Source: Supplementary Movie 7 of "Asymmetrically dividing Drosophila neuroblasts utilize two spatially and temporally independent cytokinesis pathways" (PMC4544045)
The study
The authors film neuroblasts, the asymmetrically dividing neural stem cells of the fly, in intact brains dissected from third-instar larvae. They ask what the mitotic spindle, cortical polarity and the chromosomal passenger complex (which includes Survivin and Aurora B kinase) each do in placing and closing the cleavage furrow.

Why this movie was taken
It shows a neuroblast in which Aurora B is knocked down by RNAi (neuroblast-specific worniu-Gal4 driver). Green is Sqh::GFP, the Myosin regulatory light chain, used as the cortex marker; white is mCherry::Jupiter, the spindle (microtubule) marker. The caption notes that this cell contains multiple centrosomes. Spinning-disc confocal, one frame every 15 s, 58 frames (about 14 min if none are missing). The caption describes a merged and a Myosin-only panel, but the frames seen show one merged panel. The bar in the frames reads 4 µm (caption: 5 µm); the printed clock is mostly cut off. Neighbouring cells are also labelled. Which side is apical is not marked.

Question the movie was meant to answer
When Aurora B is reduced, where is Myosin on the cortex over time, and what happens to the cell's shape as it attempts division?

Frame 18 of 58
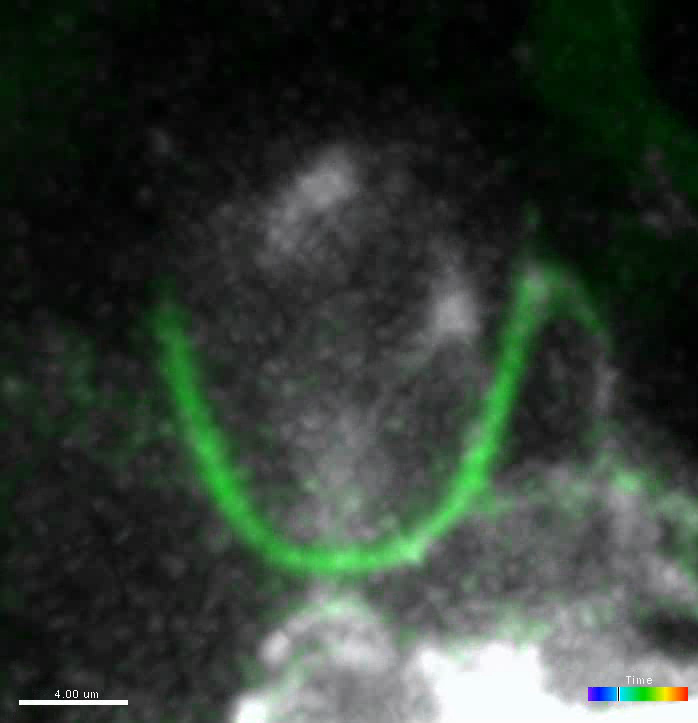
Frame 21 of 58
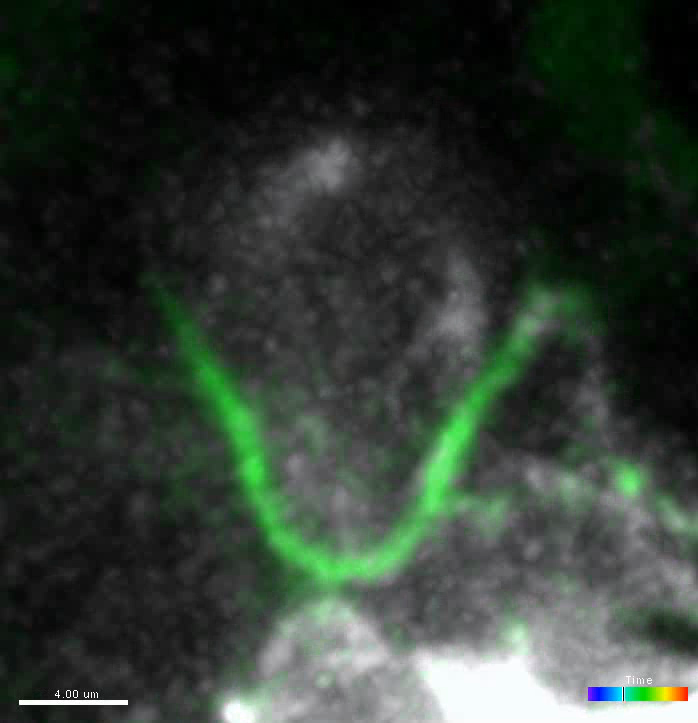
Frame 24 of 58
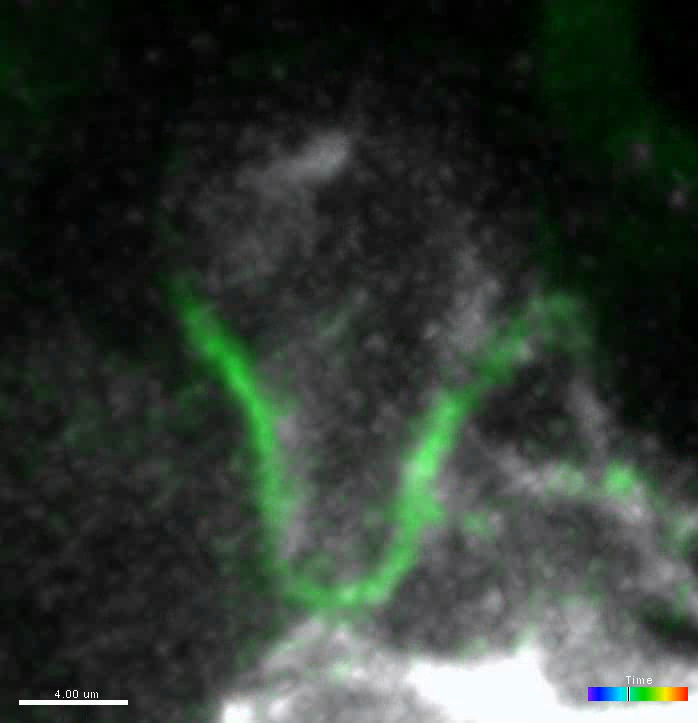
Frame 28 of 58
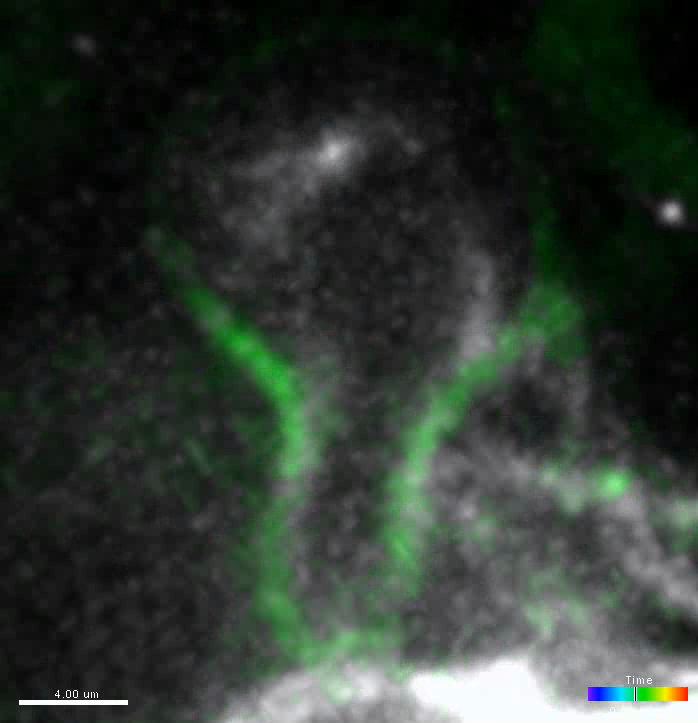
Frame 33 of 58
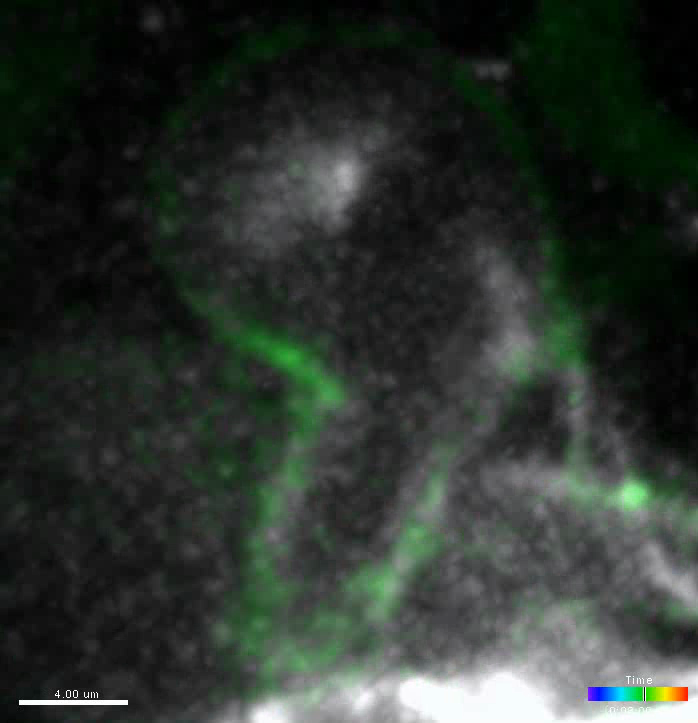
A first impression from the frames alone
Basal Myosin loss and apical Myosin return happen together, so the 'late basal clearing' may really be the onset of outflow. Basal Sqh::GFP begins to dim and break up around frames 23-25. In frames 25-28 faint Myosin lines are already climbing from the cup's shoulders up the dome, most clearly on the neighbour-facing side, and a thin rim surrounds the dome by 30-31. In wild type, basal clearing is a separate step before the later outflow from the ring (notes, citing published work). Their near overlap here allows another reading: the spindle-dependent basal clearing step may never occur, and the basal pole dims only when Myosin starts leaving the contracted cortex on the mitotic-exit schedule. The defect would then be absence of a step, not a delay. The rim seeming to fill from the shoulders favours flow over uniform recruitment, though the signal is weak.

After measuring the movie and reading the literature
Basal Myosin fades shortly before apical Myosin returns
In the one Aurora B-depleted fly neural stem cell filmed, Myosin starts to fade from the bottom and sides of the cell about 40 to 70 seconds before a faint Myosin rim begins to return at the top; the two overlap, but the movie cannot show that one is the start of the other.

What could not be tested comes first. There is one Aurora B-depleted cell, in one plane, and no way here to follow Myosin itself, so cause and direction of flow are untested.

A dividing fly neuroblast clears Myosin from its apical pole, then its basal pole, and later sends some back over both poles. With Aurora B reduced, is the basal step late, or missing, with the base fading only when outflow starts?

In this cell (1 of 1) both events are real. After separating Sqh::GFP from the white signal, basal Myosin peaks at frames 19-20, begins to fall at 20.5 (19.5-21.25) and is half gone at 24.3, also after bleaching and stretch correction. Averaged over the dome, apical Myosin starts to return at 23.25 (22.75-23.75); at the apex, at 25. The base therefore leads by about 40-70 s, less than my first threshold estimate, and the events overlap. The published Myosin-only panel confirms the rim.

Some measurements favour the missing-step idea: the base and left flank start dimming together within error, the right flank follows, and only the left shoulder stays bright to about frame 29. Others go against it: basal loss comes first, the apex rises before the lateral dome rather than after it, and apical gain is about a tenth of the loss in this plane. A short lead could still be outflow travelling to the pole.

The other movies are one cell each. In wild type the events look separate, by eye only. In the colcemid cell the base falls to the level of nearby tissue while both flanks stay bright to about frame 31, and the dome refills meanwhile. So overlap recurs, but there basal loss is selective and needs no spindle. scpo overlaps by eye but is too coarse.

The source paper already calls basal clearing delayed here (Fig 6g). Roubinet and colleagues, the nearest paper, report late basal clearing after Aurora B knockdown and a 173 s lag without a spindle; this cell's 1.9-2.8 min fits. Outflow to the poles is established, and excess polar Myosin with a wide furrow follows loss of RacGAP50C.

I favour delayed loss overlapping a near-normally timed apical return (about 55%). The missing-step reading (about 27%) is not excluded. What is new is only the timing in one cell: joint dimming of base and left flank, overlapping apical return. Basal photoconversion in several aurB cells would decide.

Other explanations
1) First reader's reading: the basal clearing step is absent and basal dimming is the onset of mitotic-exit outflow. About 27%. For: base and left flank dim together; the lead over the dome is short; excess polar Myosin with a wide tubular furrow follows loss of Pbl-A or RacGAP50C. Against: basal onset is still earlier than dome onset; apex rises before the lateral dome; apical gain is about a tenth of the loss in this plane; selective basal loss in the colcemid cell. A short delay could be outflow travelling from ring to pole, so the lead alone does not exclude it.
2) General Myosin disassembly plus uniform apical recruitment from cytoplasm. About 13%. For: dome sectors rise without an ordered front, large net loss. Against: left shoulder stays bright to about f29.5.
3) Geometry, focus or bleaching as the whole cause. About 5%. Corrected basal Myosin is still 0.47 of peak at f31, but out-of-plane movement cannot be tested.

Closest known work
Nearest: PMC5680339 (Roubinet 2017, opened), same lab: apical-to-basal clearing lag 66 s in wild type, 173 s with colcemid; Aurora B, Tum, Pav or Pbl loss abolishes lateral enrichment, and Myosin enriches basally and clears late. Same: delayed basal loss. Differs: passages read do not compare it with apical return.
PMC10238489 (Pbl isoforms 2023, opened): loss of Pbl-A or RacGAP50C gives excess polar Myosin and a wide, sometimes tubular furrow. Same: wide neck with polar Myosin. Differs: poles deplete within two minutes in the Pbl-A-lacking cells, no Aurora B knockdown in passages read.
PMC5569077 (Montembault 2017, opened): normal Myosin efflux from ring to poles, Pebble-dependent, shown by photoconversion. Same: late apical return. Differs: no Aurora B knockdown in passages read.
PMC4544045 (source, opened): same cell, 'delayed'.
Left as new: only the measured timing in one aurB cell, that base and left flank dim together and overlap the apical return.

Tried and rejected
Not possible here: photoconversion or flow tracking (rim too faint), a second aurB cell, out-of-plane control. A single polar kymograph of the whole cell was not used, as I judged the necked outline non-star-shaped; I traced the cup and sampled the dome separately. Cup paths after about f31 are noisy. The wild-type basal ROI was contaminated by neighbours. First-crossing dome onset failed on both shoulders, and the mid-left crossing at f23 was unreliable. The averaged-dome ramp fit starts earlier (f23.25) than most single sectors (f25-28), so apical onset is uncertain by about 2 frames depending on method. My first report put the lead at about 1 min; the ramp fit lowers it to 40-70 s.

